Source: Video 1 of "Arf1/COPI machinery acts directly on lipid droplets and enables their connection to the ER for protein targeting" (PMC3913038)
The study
The authors ask what the Arf1/COPI coat proteins, known from vesicle traffic, do for lipid droplets and the proteins on them, using Drosophila S2 cells, mammalian cells and purified components.

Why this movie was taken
It is an add-back experiment. S2 cells stably expressing GFP-GPAT4 (a triglyceride-synthesis enzyme of the ER and lipid droplets) were depleted of βCOP by RNAi for 4 days and given 1 mM oleate for 8 h to induce droplets. They were mixed with cells that still have COPI and express VSVG and soluble cherry, then fused by a 30 s low-pH pulse, so that the cytoplasms mix. The movie is live fluorescence in greyscale, taken to be GFP-GPAT4; no cherry or droplet dye channel is evident. The box at lower left appears to be an enlarged region; which region is not stated. The printed clock runs from 0 to 39 min over 130 frames (about 18 s apart). Whether clock zero is the moment of fusion is not stated. No scale bar is visible.

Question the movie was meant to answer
Where is GFP-GPAT4 in the cell after fusion, and does its distribution change over time, and if so how and when?

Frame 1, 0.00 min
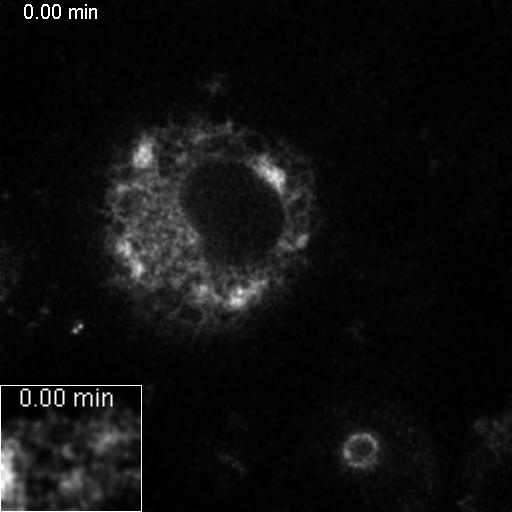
GFP-GPAT4 is at this point mainly an ER protein: it fills a fine meshwork through the cytoplasm, with brighter patches that are probably dense or stacked ER. The network surrounds a large dark oval, most likely the nucleus, which excludes this membrane protein.

GPAT4 catalyses the first step of triglyceride synthesis. Oleate loading drives cells to store fat in lipid droplets, oil cores covered by a single phospholipid layer. From other work, GPAT4 sits in the ER by a membrane hairpin and can move along ER–droplet membrane bridges onto some droplets, where local synthesis makes them grow. Losing COPI blocks this relocation, perhaps because Arf1/COPI removes phospholipid from the droplet surface and so allows bridges to form. Fusion with a COPI-containing cell tests whether restored coat lets existing GPAT4 reach droplets.

Inside the cell, no strong GPAT4 rings stand out. A few small dark spaces near the periphery have only faint edges and could be uncoated droplets or gaps in the ER; without a droplet dye I cannot tell. The enlarged region likewise shows patchy network, with one small curved feature. A bright ring lies outside this cell, perhaps a coated droplet in a dim neighbour. The fusion partner is not identifiable in this channel.

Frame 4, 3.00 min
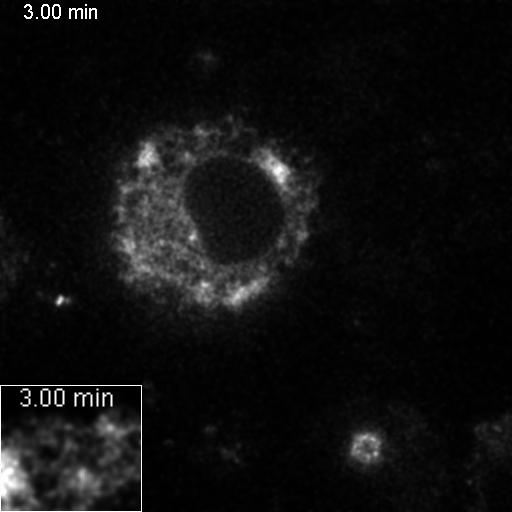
GFP-GPAT4 stays in the ER over these three minutes, and no droplet in this cell visibly gains a coat. The fine meshwork rearranges from minute to minute, as ER tubules normally do, while the dense patches beside the nucleus and at the cell edge largely hold their places. The pair on the side away from the nucleus becomes less distinct. A small bright spot at the nuclear margin persists from about 1 min; it could be an ER junction or GPAT4 gathering on a small droplet, but it shows no hollow centre.

The faint-edged spaces near the periphery shrink or disappear, which favours gaps in a moving network over stable droplets, although a slight focus change could do the same. The ring outside the cell also narrows and looks beaded, probably for that reason.

If COPI has already been delivered, relocation is not immediate: coat may first have to spread, act on droplet surfaces and allow ER bridges to form.

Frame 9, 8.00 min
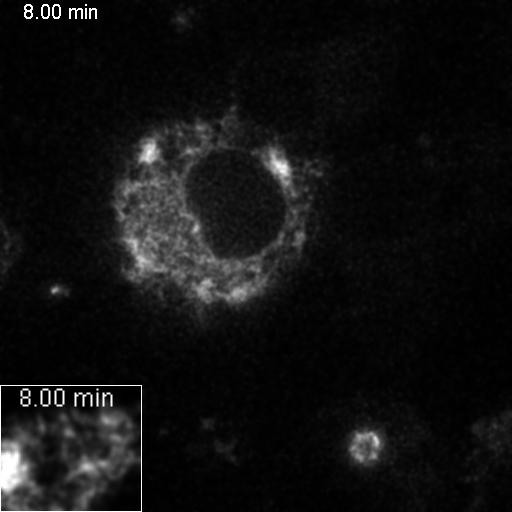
GFP-GPAT4 is still an ER protein at 8 min, with no convincing droplet coat in this cell, but it is now spreading into two touching cells. Their cytoplasm was barely above background earlier; by 8 min the upper neighbour has roughly doubled its excess over background since 3 min, and GPAT4 begins to trace its nuclear envelope. The side neighbour rises more slowly. GPAT4 is anchored in membrane, so this pattern points to ER that has joined after fusion. A dim cell further off does not brighten, which argues against a change in exposure. In a similar fusion assay, cytosol and ER mix within minutes [PMC9481466], so COPI has probably arrived too, though it is not labelled.

In this cell a thin line of GPAT4 traces the nuclear edge more clearly, which strengthens the nuclear reading. The spot at the nuclear margin stays on this line without opening into a ring, so an ER junction is the simpler explanation. Curved ER loops appear at the cell edge and are lost within a minute or two. The enlarged region appears to lie beside the dense ER patch at the cell's upper edge, where a dark space recurs with an incomplete border; it could be an uncoated droplet, a vacuole or an ER gap.

The structure outside this cell persists with a thick, beaded border, so it is less clearly a droplet coat.

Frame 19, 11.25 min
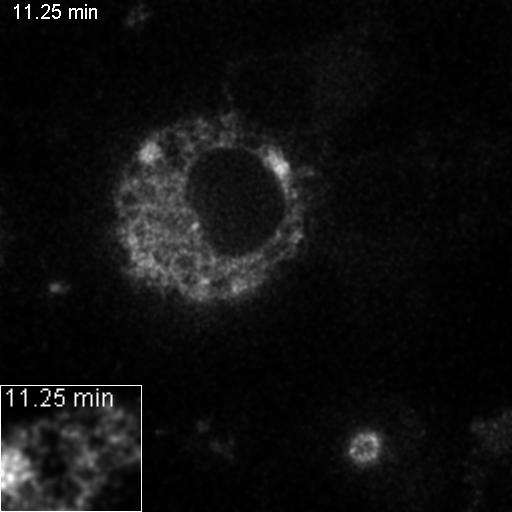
GFP-GPAT4 remains in the ER and nuclear envelope through 11.25 min, but the network now outlines round spaces that could be uncoated droplets. In the enlarged region, the dark space beside the dense patch becomes sharply round around 9.25–9.5 min. It stays dark afterwards, while its border breaks up again and never becomes much brighter than nearby ER. Just below the patch, two smaller round spaces also hold their places over these minutes, with dim ER rims. Such persistence makes droplets or vacuoles more likely than passing ER gaps. A droplet receiving GPAT4 should gain a continuous rim that brightens, so these are probably surfaces with ER wrapped around them.

The dense ER patches look dimmer and more diffuse, through membrane spreading, bleaching or focus.

Both touching neighbours keep gaining GPAT4. The upper one has a complete, faint nuclear envelope, and the side one now shows a dark nuclear oval within faint cytoplasm. That makes it very probable that they are fusion partners whose ER has joined this cell's, although the connecting membrane itself is not resolved. The ER can therefore mix between cells well before any lasting droplet coat forms here.

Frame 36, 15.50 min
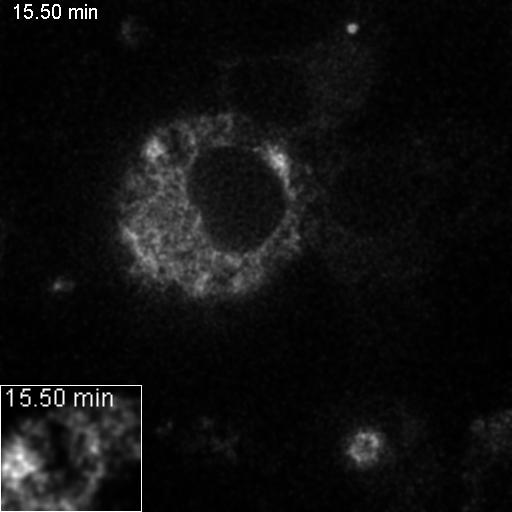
GFP-GPAT4 is still held in the ER and nuclear envelope at 15.5 min, with no lasting droplet coat in this cell. In the enlarged region, a small ring of GPAT4 closes near 12 min but has collapsed to a spot by 12.75 min. Such a brief loop fits ER remodelling better than enzyme committed to a droplet. The dark space beside the dense patch stays and looks larger and elongated at 15.5 min, probably a cluster of small round spaces rather than one droplet, yet GPAT4 does not build up around it. The two round spaces just below the patch also persist without brighter rims.

The spot at the nuclear margin fades after 14 min, which supports a transient ER junction or loss of focus.

The two fusion partners keep filling with GPAT4. The side partner's nuclear oval now stands out clearly, and the upper partner has reached most of the level it will hold if its slowing rise continues. A compact spot appears at the upper partner's far edge near 12.75 min and brightens several-fold by 15.5 min. Without a hollow centre, it could be a small droplet capturing GPAT4 in a cell that still has COPI, or a particle entering focus.

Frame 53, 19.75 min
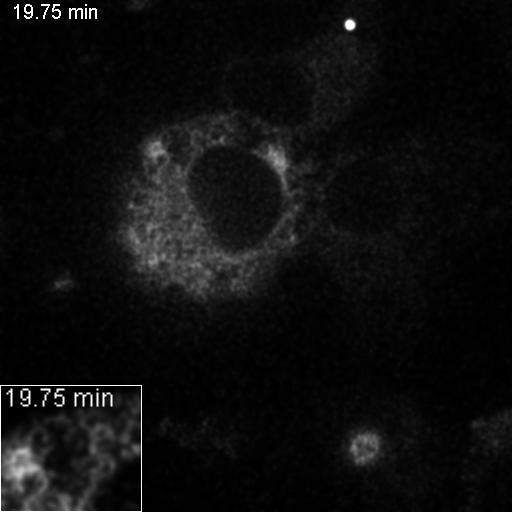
GPAT4 still resides mainly in the ER and nuclear envelope, and no droplet has gained a lasting coat. Several small loops are well outlined at 19.75 min around and beside the dense ER patch at the cell's upper edge, but they are not new. The two just below the patch surround round spaces that have kept their places since about 9 min. Their rims are no brighter than nearby ER and show no build-up, so the likeliest reading is uncoated droplets or vacuoles with ER wrapped around them, seen more clearly in some frames than others. The surfaces would then be present and touched by ER, while the step that lets GPAT4 cross is still missing.

The two fusion partners go on gaining GPAT4 more slowly, and each shows a dark nucleus within an ER-like pattern, so the ER has been shared for at least ten minutes without visible relocation in this cell. The compact spot at the upper partner's far edge brightens until about 18.5 min and then holds. It could be a small droplet in a COPI-containing partner capturing GPAT4, but it shows no hollow centre, so an aggregate or particle coming into focus is not excluded.

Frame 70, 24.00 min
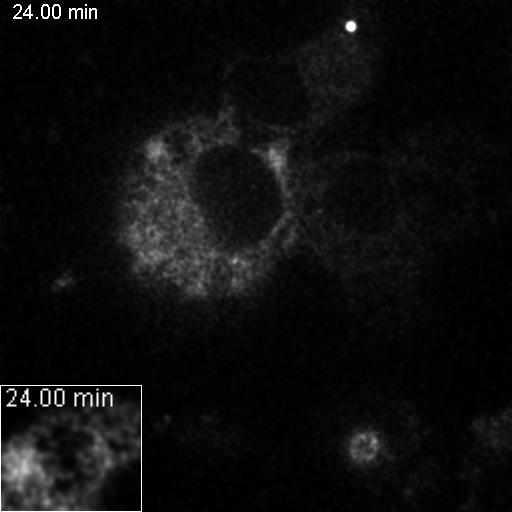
GFP-GPAT4 still sits mainly in the ER. The round spaces below the dense patch keep their places through 24 min, with ER rims that flicker from frame to frame but do not strengthen. Stable bare spaces with unchanging rims fit droplets wrapped by ER, with enzyme not yet committed to their surfaces, better than droplets being loaded. The larger dark space beside the patch also persists in the enlarged region, and by 24 min GPAT4 borders its far side as a thicker arc. That arc is still patchy and no brighter than the dense ER, so it is at most a candidate coat.

The stronger change is at the cell's border. The ER band over the nucleus thins and opens from about 22.5 min, next to the upper partner's nucleus, while a GPAT4 strand reaches along that nucleus's edge. The side partner's nucleus also gains a faint rim. This fits nuclei and ER rearranging in a shared cytoplasm, although a neighbour pressing inward could look similar. Both partners still gain a little GPAT4, and the compact spot at the upper partner's far edge stays bright without a hollow centre.

This cell's ER has dimmed since about 9 min, when imaging became four times more frequent, so bleaching probably contributes besides loss to the partners.

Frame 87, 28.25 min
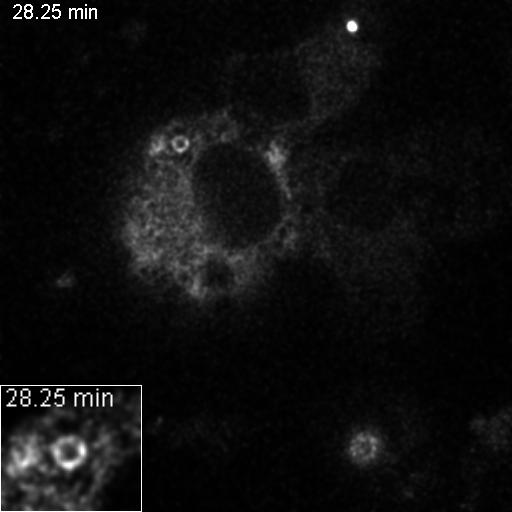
GPAT4 now gathers on what is very probably a lipid droplet, the first convincing relocation in this cell. At 26.75 min the space beside the dense ER patch has only a faint, broken outline within it. By 27.0 min a thin closed ring stands there, about as bright as average ER; by 27.5 min it is nearly twice as bright, and by 28.25 min about two and a half times, above almost all nearby ER. About twenty minutes after ER sharing became visible, loading takes a minute or two. That fits a switch: restored COPI probably changes the droplet surface until an ER bridge forms, then existing GPAT4 diffuses across and is retained. A coated droplet rising into focus is less likely, because the ring is hollow from the start and keeps one radius while its rim brightens.

The ring is smaller than the space bordered by the thick arc at 24 min, so that arc was probably ER rather than a coat.

Targeting is not cell-wide. A small round space right beside the ring stays bare, as do the two below the dense patch and a larger one near the lower edge, clearer from 26.75 min. Most GPAT4 remains in the ER.

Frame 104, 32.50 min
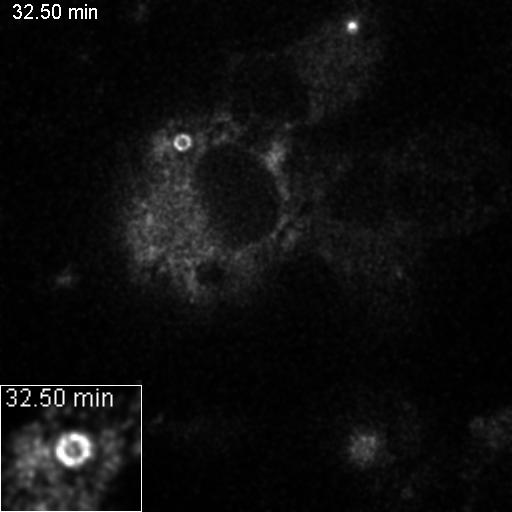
GPAT4 stays on the droplet, so the relocation is stable, unlike the brief loop near 12 min. The ring remains closed throughout; its rim keeps brightening until about 31 min, when it is more than three times as bright as average ER, and then levels off. The ER, including the dense patch beside the droplet, meanwhile dims. One small droplet probably cannot drain so much ER, so bleaching and spread into the fused partners likely contribute. A rim that brightens against this decline points to delivery and retention, probably through an ER bridge, which is not resolved here. The plateau may mean that the surface is nearly filled.

The droplet does not visibly enlarge, as expected if new triglyceride takes longer to build up than enzyme does. The round spaces beside it and the dark space near the lower edge still gain no coat, so targeting remains selective, or those spaces are not droplets.

In the partners, the compact spot in the upper cell begins to dim after about 31 min, while a new small spot appears in the side cell near 32 min. Neither shows a hollow centre.

The structure outside the cell blurs into a granular patch, which weakens my earlier reading of it as a coated droplet.

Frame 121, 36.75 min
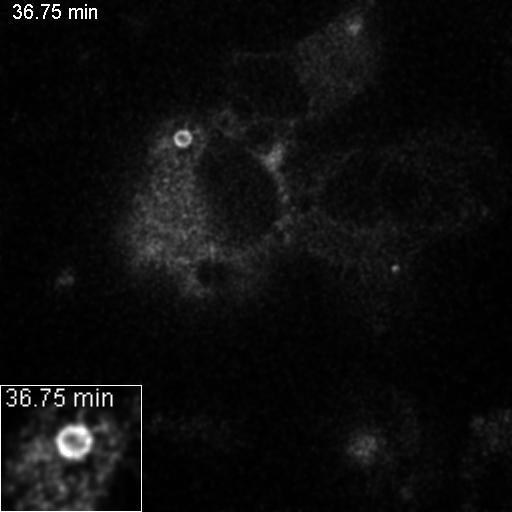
GPAT4 is now held on the droplet rather than visibly accumulating: the closed rim stays about four times as bright as average ER through 36.75 min, but its own brightness has been level since about 31 min. The droplet's surface may be nearly filled, or slow delivery may be offset by bleaching, which probably also contributes to the continued dimming of the ER. The droplet drifts slightly toward the cell edge with its coat intact, so the enzyme moves with it. Its size does not measurably change, so there is no sign yet of growth from local triglyceride synthesis.

No second droplet in this cell gains a coat; the dark space near the lower edge remains bare.

In the side partner, GPAT4 keeps rising and outlines the nucleus a little better. The small spot there, first seen near 32 min, brightens steadily through the interval. This could be GPAT4 collecting on a tiny droplet, but no hollow centre is resolved. The upper partner's compact spot fades and blurs by 36.75 min, probably by leaving focus, so it cannot be counted as stable droplet targeting.

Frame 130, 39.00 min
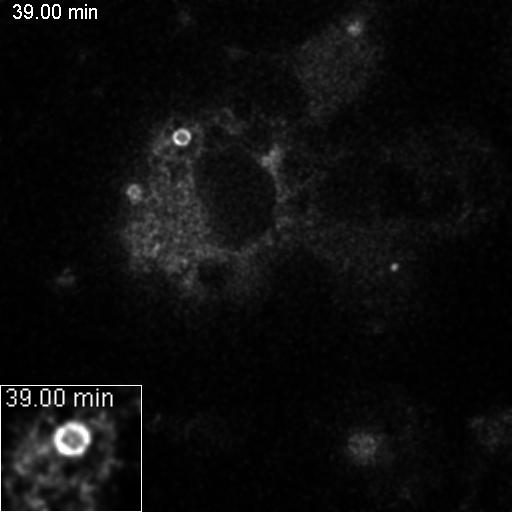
A second GPAT4-coated droplet very probably now sits at the cell's outer edge, on the side away from the nucleus, so coated surfaces are no longer confined to one droplet. A faint GPAT4 signal is there by about 37.5 min. At 38.25 min it looks like a small ring, then blurs, and at 39 min it is a clearer ring, still brightening but dimmer than the first droplet's coat. Unlike the first, it starts as a filled patch and only later shows a weak centre, no bare space was seen there before, and the ER meshwork sharpens over the same minute. A droplet coated earlier and entering focus is therefore more likely than fresh loading.

The first droplet keeps its closed, bright rim at the same size, about 12 min after it formed, which supports stable retention at a plateau. The small spot in the side partner also goes on brightening. Most of the ER still holds GPAT4, and the dark space near the lower edge stays bare. Relocation here is thus late, droplet by droplet and incomplete, consistent with restored COPI enabling a rare step, probably ER bridge formation. GPAT4 spread through both partners' ER is strong evidence of fusion, but the cherry signal that would confirm cytoplasmic mixing, and COPI itself, are not shown.

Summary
GPAT4 makes triglyceride precursors in the ER and can reach lipid droplets over ER–droplet membrane bridges; this targeting requires Arf1/COPI [PMC9481466]. In this COPI-depleted cell, GFP-GPAT4 begins in the ER meshwork, its dense patches and later a clear nuclear envelope line. From about 5–8 min it spreads into two touching cells in an ER and nuclear-envelope pattern, rising quickly until about 15 min and then more slowly, while a dim cell further off stays level. These are very probably fusion partners sharing ER. Small round spaces near the dense patch persist from about 9 min with ER rims but no brightening coat, and one brief loop closes and collapses near 12 min. At 27.0 min a closed ring forms beside the patch. It outshines nearly all nearby ER by 28.25 min, brightens until about 31 min, then holds its brightness and size to 39 min. A second, dimmer ring is present at the outer edge by 38.25–39 min, probably entering focus. Much GPAT4 remains in the ER, which dims through spread to partners and probably bleaching. Restored COPI probably allows an ER bridge to form, after which existing GPAT4 crosses and is retained.

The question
GFP-GPAT4 is in the ER and nuclear envelope at first (0–26.75 min), also in the partners' ER from about 5–8 min, then on one very probable droplet from 27.0 min, and probably a second by the end. Its distribution on droplets therefore changes late, abruptly and incompletely, roughly 20 min after ER sharing becomes visible. The frames at 8.00, 19.75, 28.25, 32.50 and 39.00 min show this best. The movie answers clearly where GPAT4 goes in this cell, but only partly whether COPI from fusion causes it. The partners' rising GPAT4 reports membrane fusion, but COPI, cherry and droplets are not marked, clock zero may not be fusion, and no unfused or COPI-depleted partner control is shown. Entry into focus is unlikely for the first ring, which is hollow and of constant radius from the start, but likely for the second.

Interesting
1. The first droplet loads within a few minutes, while ER sharing with the partners is visible some 20 min earlier. This could mean bridge formation is the slow, rare step and diffusion is fast. Moderately sure, from one droplet. Test: image volumes with a droplet dye, bleach the ring and measure recovery, and look for a bridge by correlative electron tomography.

2. Round spaces beside and below the coated droplet, and a larger one near the lower edge, stay bare while it is coated. Droplets may differ in surface phospholipid or COPI access. Low to moderate confidence, since they persist for many minutes but may be vacuoles. Test: label droplets and COPI together, and compare coat arrival with GPAT4 loading.

3. Compact GPAT4 spots brighten in the partners, one from about 12.75 min, before any lasting ring in the donor, and another from about 32 min. Droplets in COPI-containing partners may already be competent to capture GPAT4. Low confidence: no hollow centre is resolved, and focus or aggregates could explain them. Test: use cherry to identify partners, label their droplets beforehand, and repeat with COPI-depleted partners.

